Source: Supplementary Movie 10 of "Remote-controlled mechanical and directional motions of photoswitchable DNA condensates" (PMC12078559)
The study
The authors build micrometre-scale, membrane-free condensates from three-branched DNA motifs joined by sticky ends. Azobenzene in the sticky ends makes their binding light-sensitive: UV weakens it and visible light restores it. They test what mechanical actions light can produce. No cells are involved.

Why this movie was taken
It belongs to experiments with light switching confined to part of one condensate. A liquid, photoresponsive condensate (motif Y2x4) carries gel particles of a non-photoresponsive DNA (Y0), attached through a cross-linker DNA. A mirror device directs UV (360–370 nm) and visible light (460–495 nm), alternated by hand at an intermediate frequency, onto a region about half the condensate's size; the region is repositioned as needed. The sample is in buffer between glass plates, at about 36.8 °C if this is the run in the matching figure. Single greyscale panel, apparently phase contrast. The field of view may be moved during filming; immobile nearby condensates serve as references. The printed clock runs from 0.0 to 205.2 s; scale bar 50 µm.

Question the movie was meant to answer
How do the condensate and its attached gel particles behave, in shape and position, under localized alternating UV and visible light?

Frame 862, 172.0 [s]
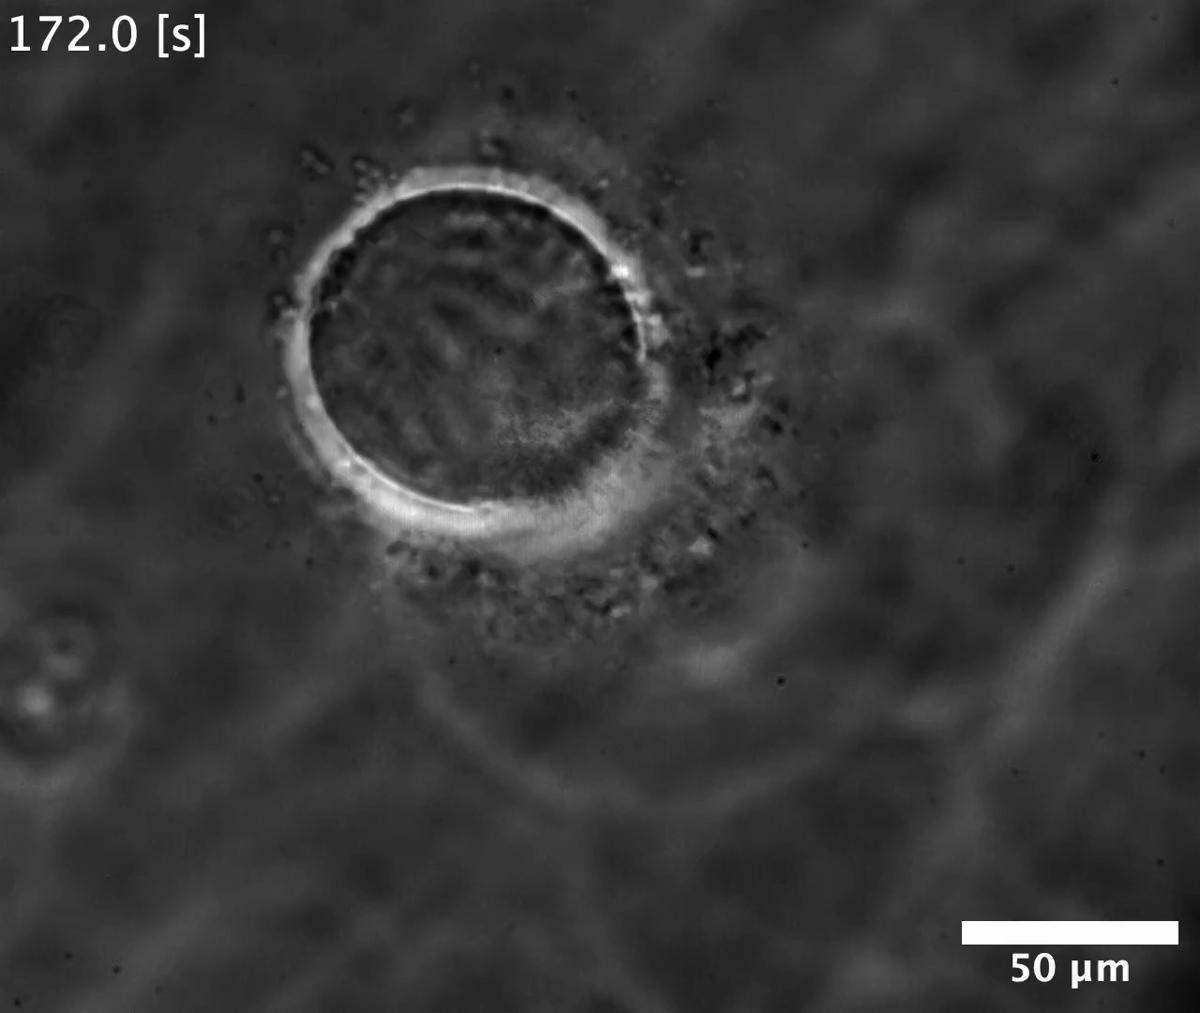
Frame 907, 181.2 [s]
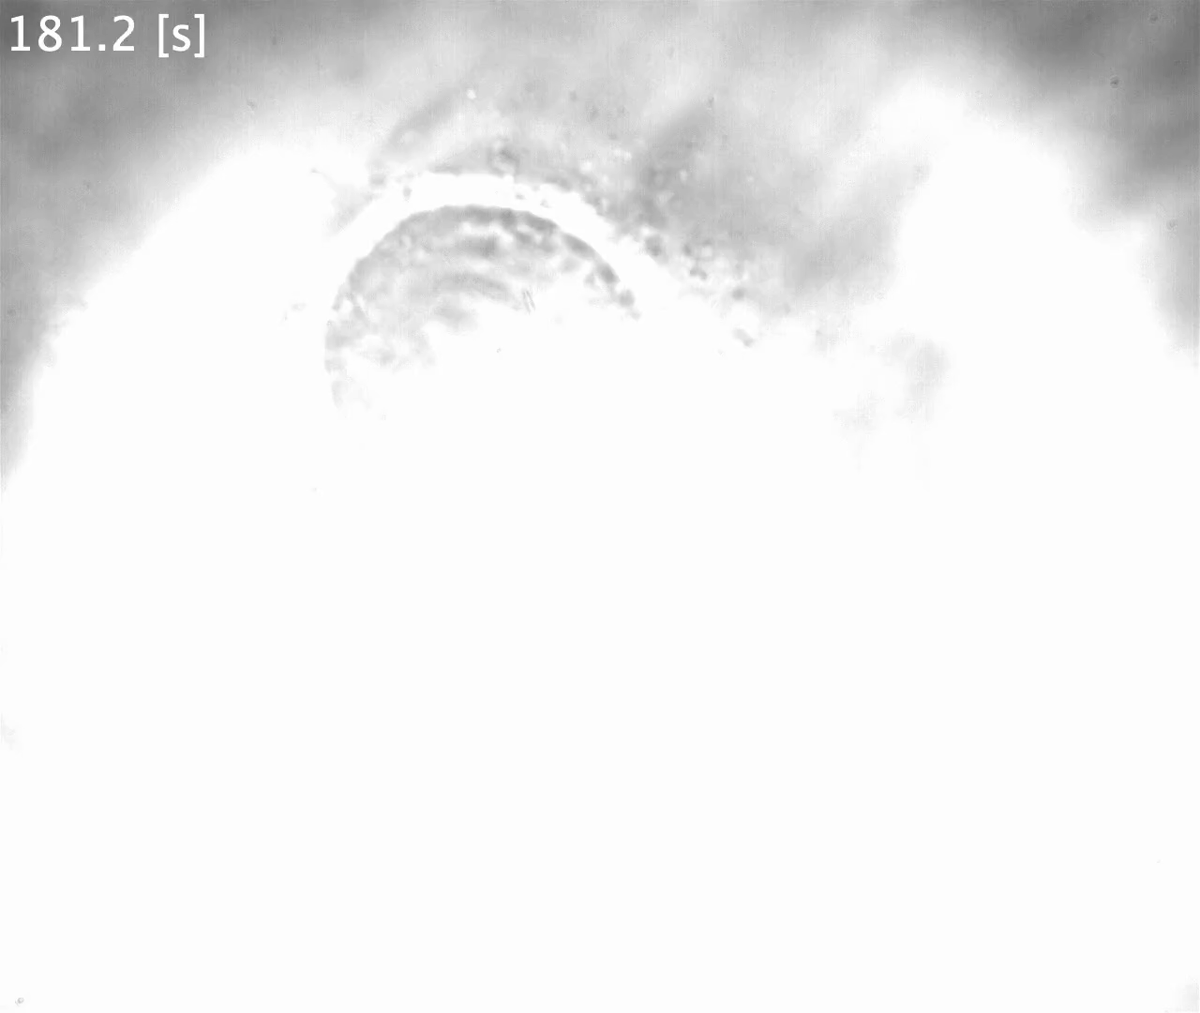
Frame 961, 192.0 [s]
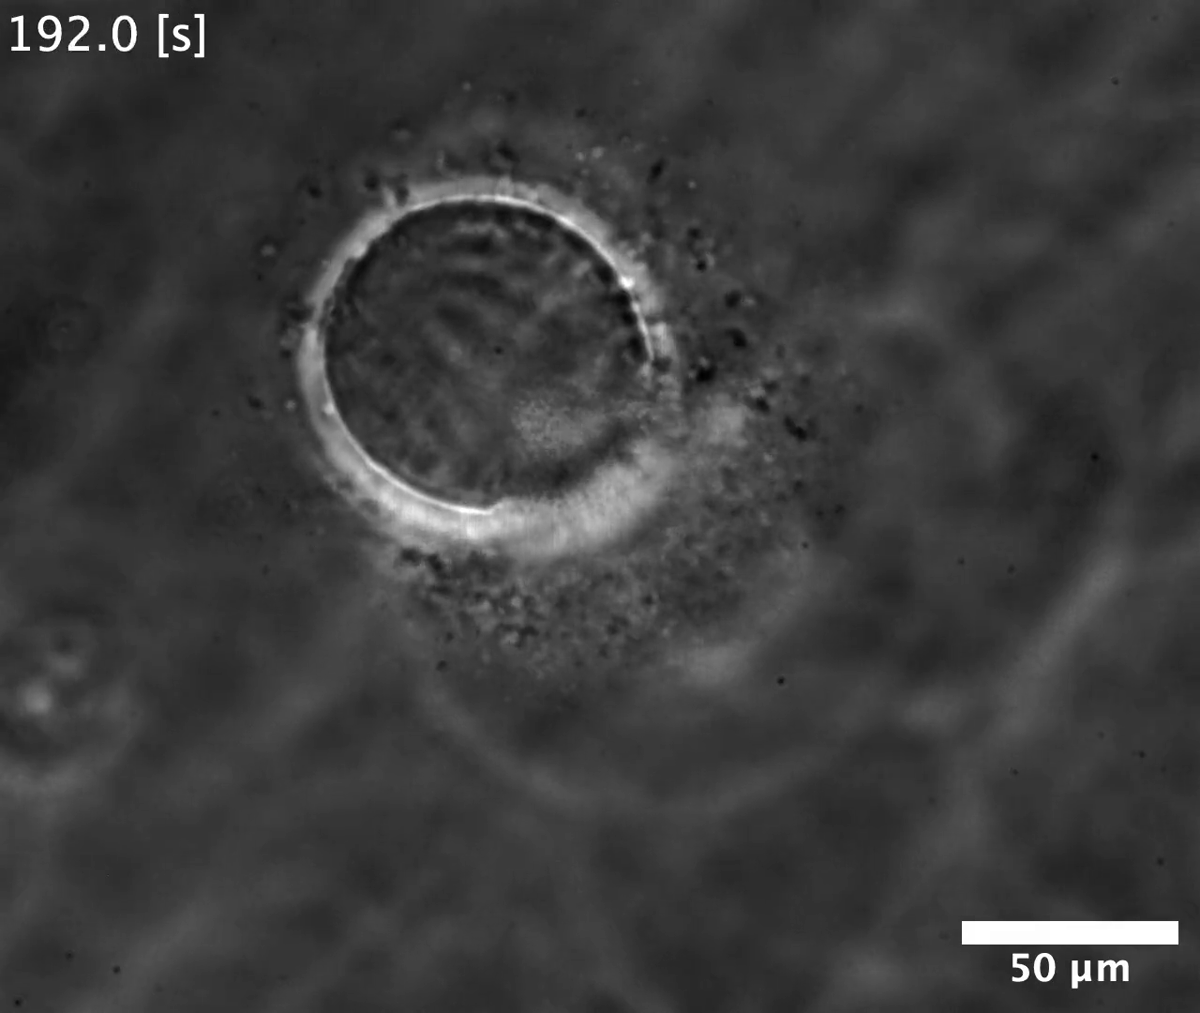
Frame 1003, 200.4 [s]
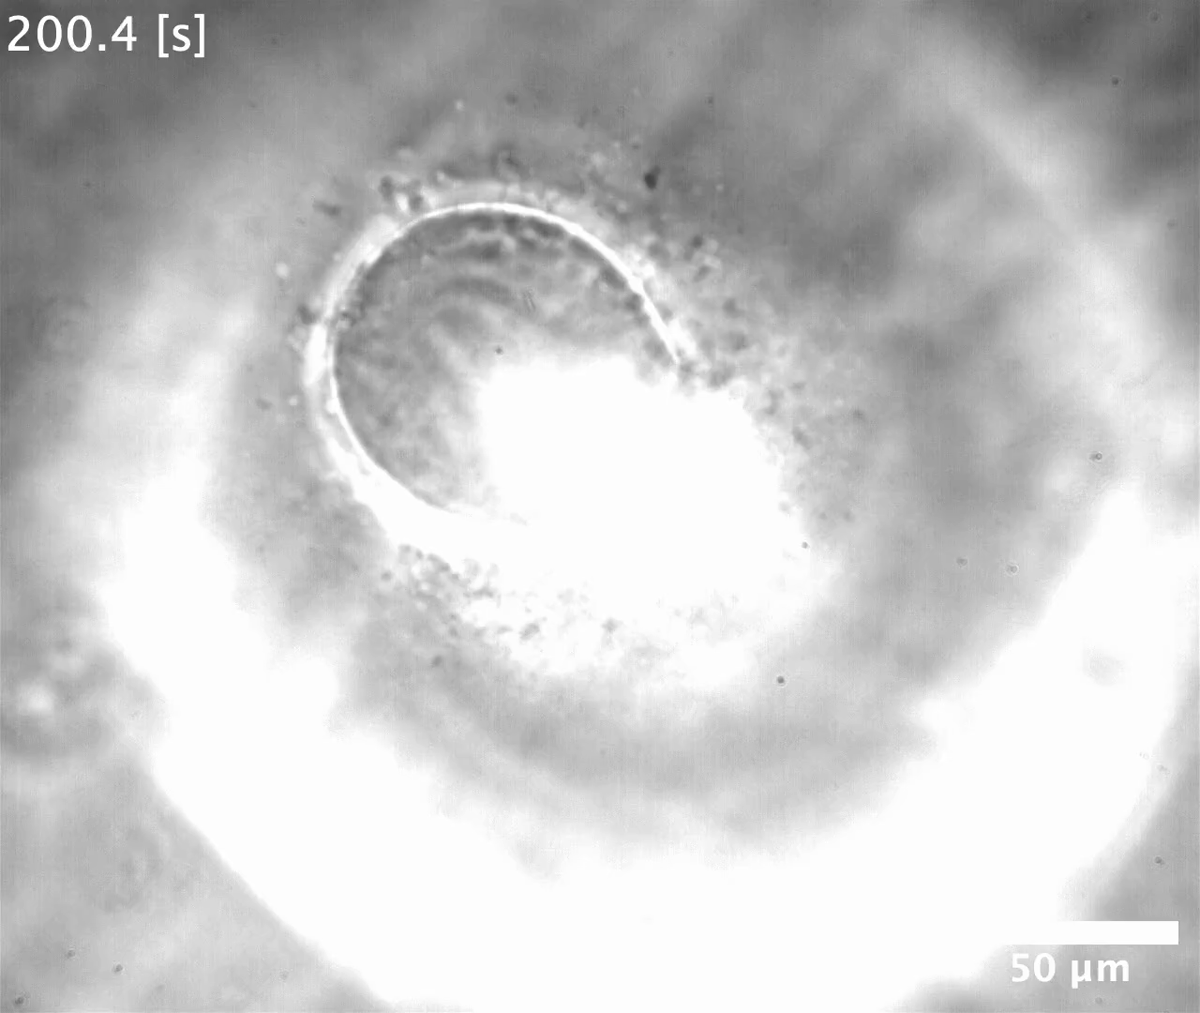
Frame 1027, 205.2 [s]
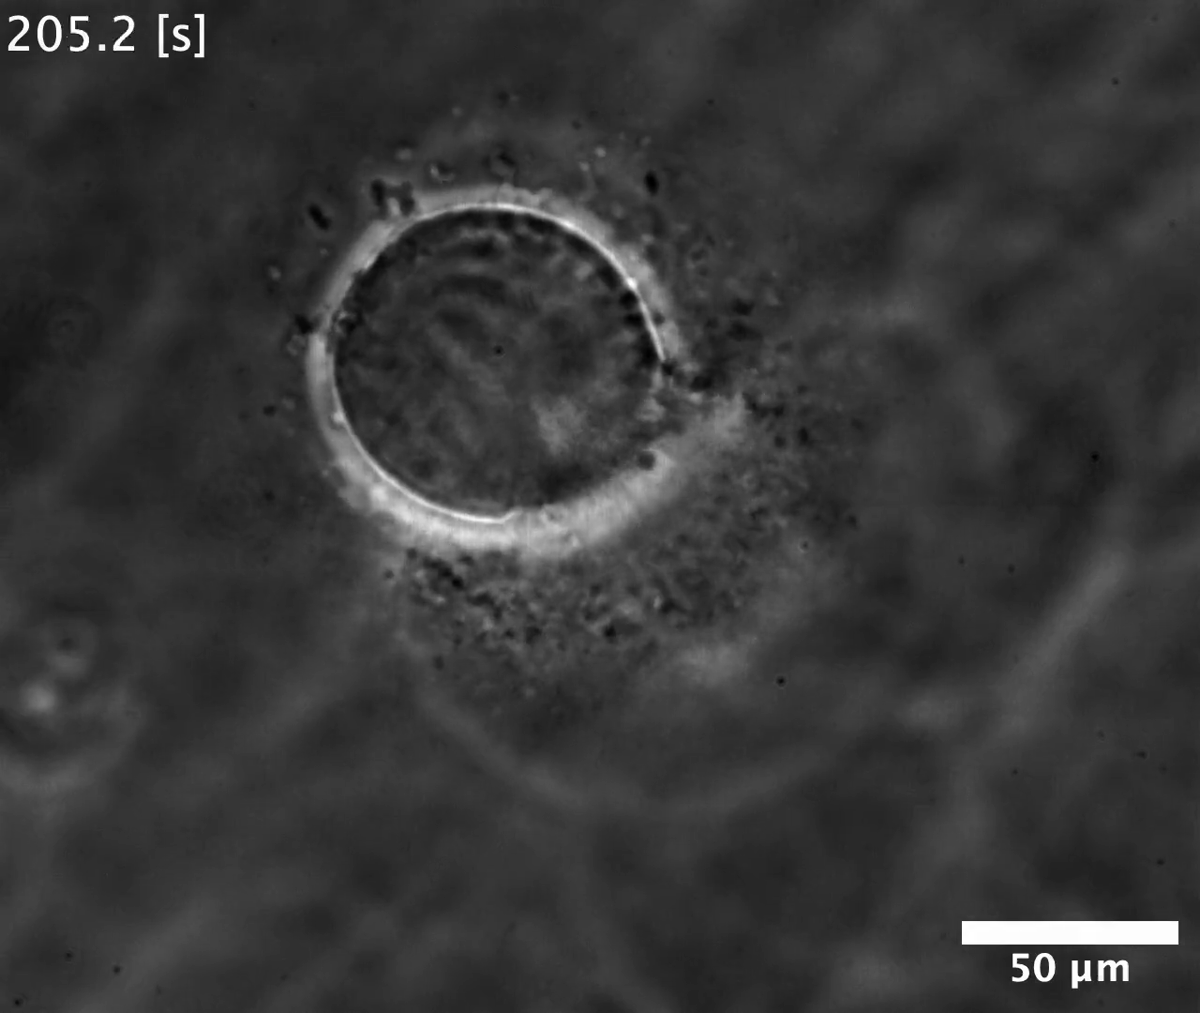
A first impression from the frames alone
The phase of the cycle that produces forward motion switches. Seen (earlier notes): in most early cycles the droplet advances on recondensation and slips back while open. At 174.4–178 s and 192–197 s it advances 2–3 µm during and just after the likely UV glow, then gains little on rebinding. The cycle starting at 156.8 s still slipped back about 3 µm, so the change comes between two cycles and not simply after the long rest. Inference: the same stimulus can drive at least two modes, a pull by rebinding and a release or extrusion by UV. The background describes nothing that would reverse the sign.

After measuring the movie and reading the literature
Late UV pulses move the DNA droplet forward
In 7 of 9 light cycles of one movie a DNA droplet ended its UV phase further from the light, but in the last 2 it ended about 2.5 µm closer and then gained almost nothing under visible light; why is untested.

The missing test comes first: there is no log of where or how strongly the UV fell, so the cause of what follows is open.

A liquid DNA droplet is lit on one side with UV, which loosens its bonds, then visible light, which restores them. The authors say it is pulled toward the lit region by DNA flowing back under visible light. The first reader claimed that the forward phase switches near the end.

The pixels show the change. Brightness gives the pulse times. In 7 of 9 UV phases the rear rim ends further from the light, by 0.2 to 5.4 µm, and gains 4 to 11 µm in the visible phase. In the last 2 of 9 it gains 2.4 and 2.8 µm under UV and 0.55 and 0.15 µm afterwards (59, 175 and 192 s checked by direct matching). Background shift is 0.13 µm or less, rest noise 0.03 µm, and interior texture moves too.

Several results narrow the claim. Forward motion during the pulse is not new: it occurs in 5 of 9 pulses, three of them early and then undone by slip. At 175 s the droplet was already creeping forward, and that creep alone would give about 2.1 of the 2.4 µm. At 192 s it started from rest, but there the UV glow inside the droplet was about half that of the other measured pulses and most off-axis. So neither late cycle is a clean repeat of an earlier stimulus. Against light placement as the whole story, 175 s resembles three slipping cycles in glow and overlap.

The cargo-free movie does not repeat it: 14 of 19 UV pulses drive retreat, strongest late, and the forward exceptions ride on earlier creep or a poor reference. The reader's two UV modes are a fair description of this droplet, but a mechanism that reverses sign is not shown. A prompt pull by lowered tension at the dissolving front, opposed by a push of released DNA, fits but is untested; a hazy, unsealed front preceded both late cycles and also two slipping ones.

The source already plots UV-phase displacements of both signs for pull-swimming (Supplementary Fig. 11c), without order in time; Fig. 7j stops at 104 s. The nearest opened precedent is protein condensates swimming toward dissolution. What remains new is small: the order of events in one run. Identical logged pulses at a fixed offset, on sealed and half-open fronts, would decide.

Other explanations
1) Lit patch moved, shrunk or dimmed by the operator. For: the region was repositioned by hand at each switch. At 192 s the UV glow inside the droplet per area was 1.2 against 2.0-2.9 in the other 7 measured pulses, the patch was 6.2 µm off-axis (others at most 3.0), overlap 0.22. From 157 to 175 s overlap fell 0.33 to 0.26 and offset rose 37 to 42 µm. Against as sole cause: 13, 29 and 77 s had similar glow (2.0-2.2) and overlap (0.21-0.28) to 175 s (2.2, 0.26) yet all slipped. Glow is scattered light, not dose, and the circle fits carry about 2 µm error. About 45% as main cause.
2) Leftover forward creep from the visible phase. For: accounts for most of the 175 s net advance. Against: none before 192 s; 175 s speeds up during the pulse. About 20% as main cause at 175 s, low at 192 s.
3) Stage, focus or contrast artefact. Against: stage at most 0.13 µm, noise 0.03 µm, interior moves too, refocus at 144.6 s precedes both outcomes. Under 5%.
4) Contact with an out-of-focus condensate, 3D rolling, or grain shell blocking slip. Cannot be tested in one plane; about 15% as contributor.

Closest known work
Nearest, opened: PMC12078559 (source; same system; both signs appear as pooled scatter in Supplementary Fig. 11c; lacks order within a run). PMC11082165 'Phase-separated droplets swim to their dissolution' (opened): protein condensates swim toward dissolving conditions through lower interfacial tension; same direction as the UV-phase advance; differs in being driven by chemical gradients, in protein droplets, without alternating light. Left as new: only the time order in one run (2 of 9 cycles) and the forward-then-slip sequence inside some UV phases (3 of 9).
Not opened, titles and abstract openings only: PMC10275875 (DNA droplets moved by popping vacuoles), PMC9091213 (Janus droplets with reversible direction), PMC12333417 (push-pull in sessile droplets).

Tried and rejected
Stage drift as cause: too small. Lit patch as sole cause: not rejected; for 192 s it is favoured by the lower glow, for 175 s it is not (replacing the poor circle fits of a check at 13, 29 and 44 s). Two visible flashes beforehand as predictor: also true of the slipping 59 s cycle. Front opening angle: automatic values unusable, several circle fits failed, so the resealing idea has no number behind it. First late track stuck from 148 to 157 s, rerun in a check. Interior tracking across 157 s failed because frame 795 is dark. A check gave no output, rerun as a check. Not runnable: logged dose and position, identical repeated pulses, a kymograph inside the saturated flashes.

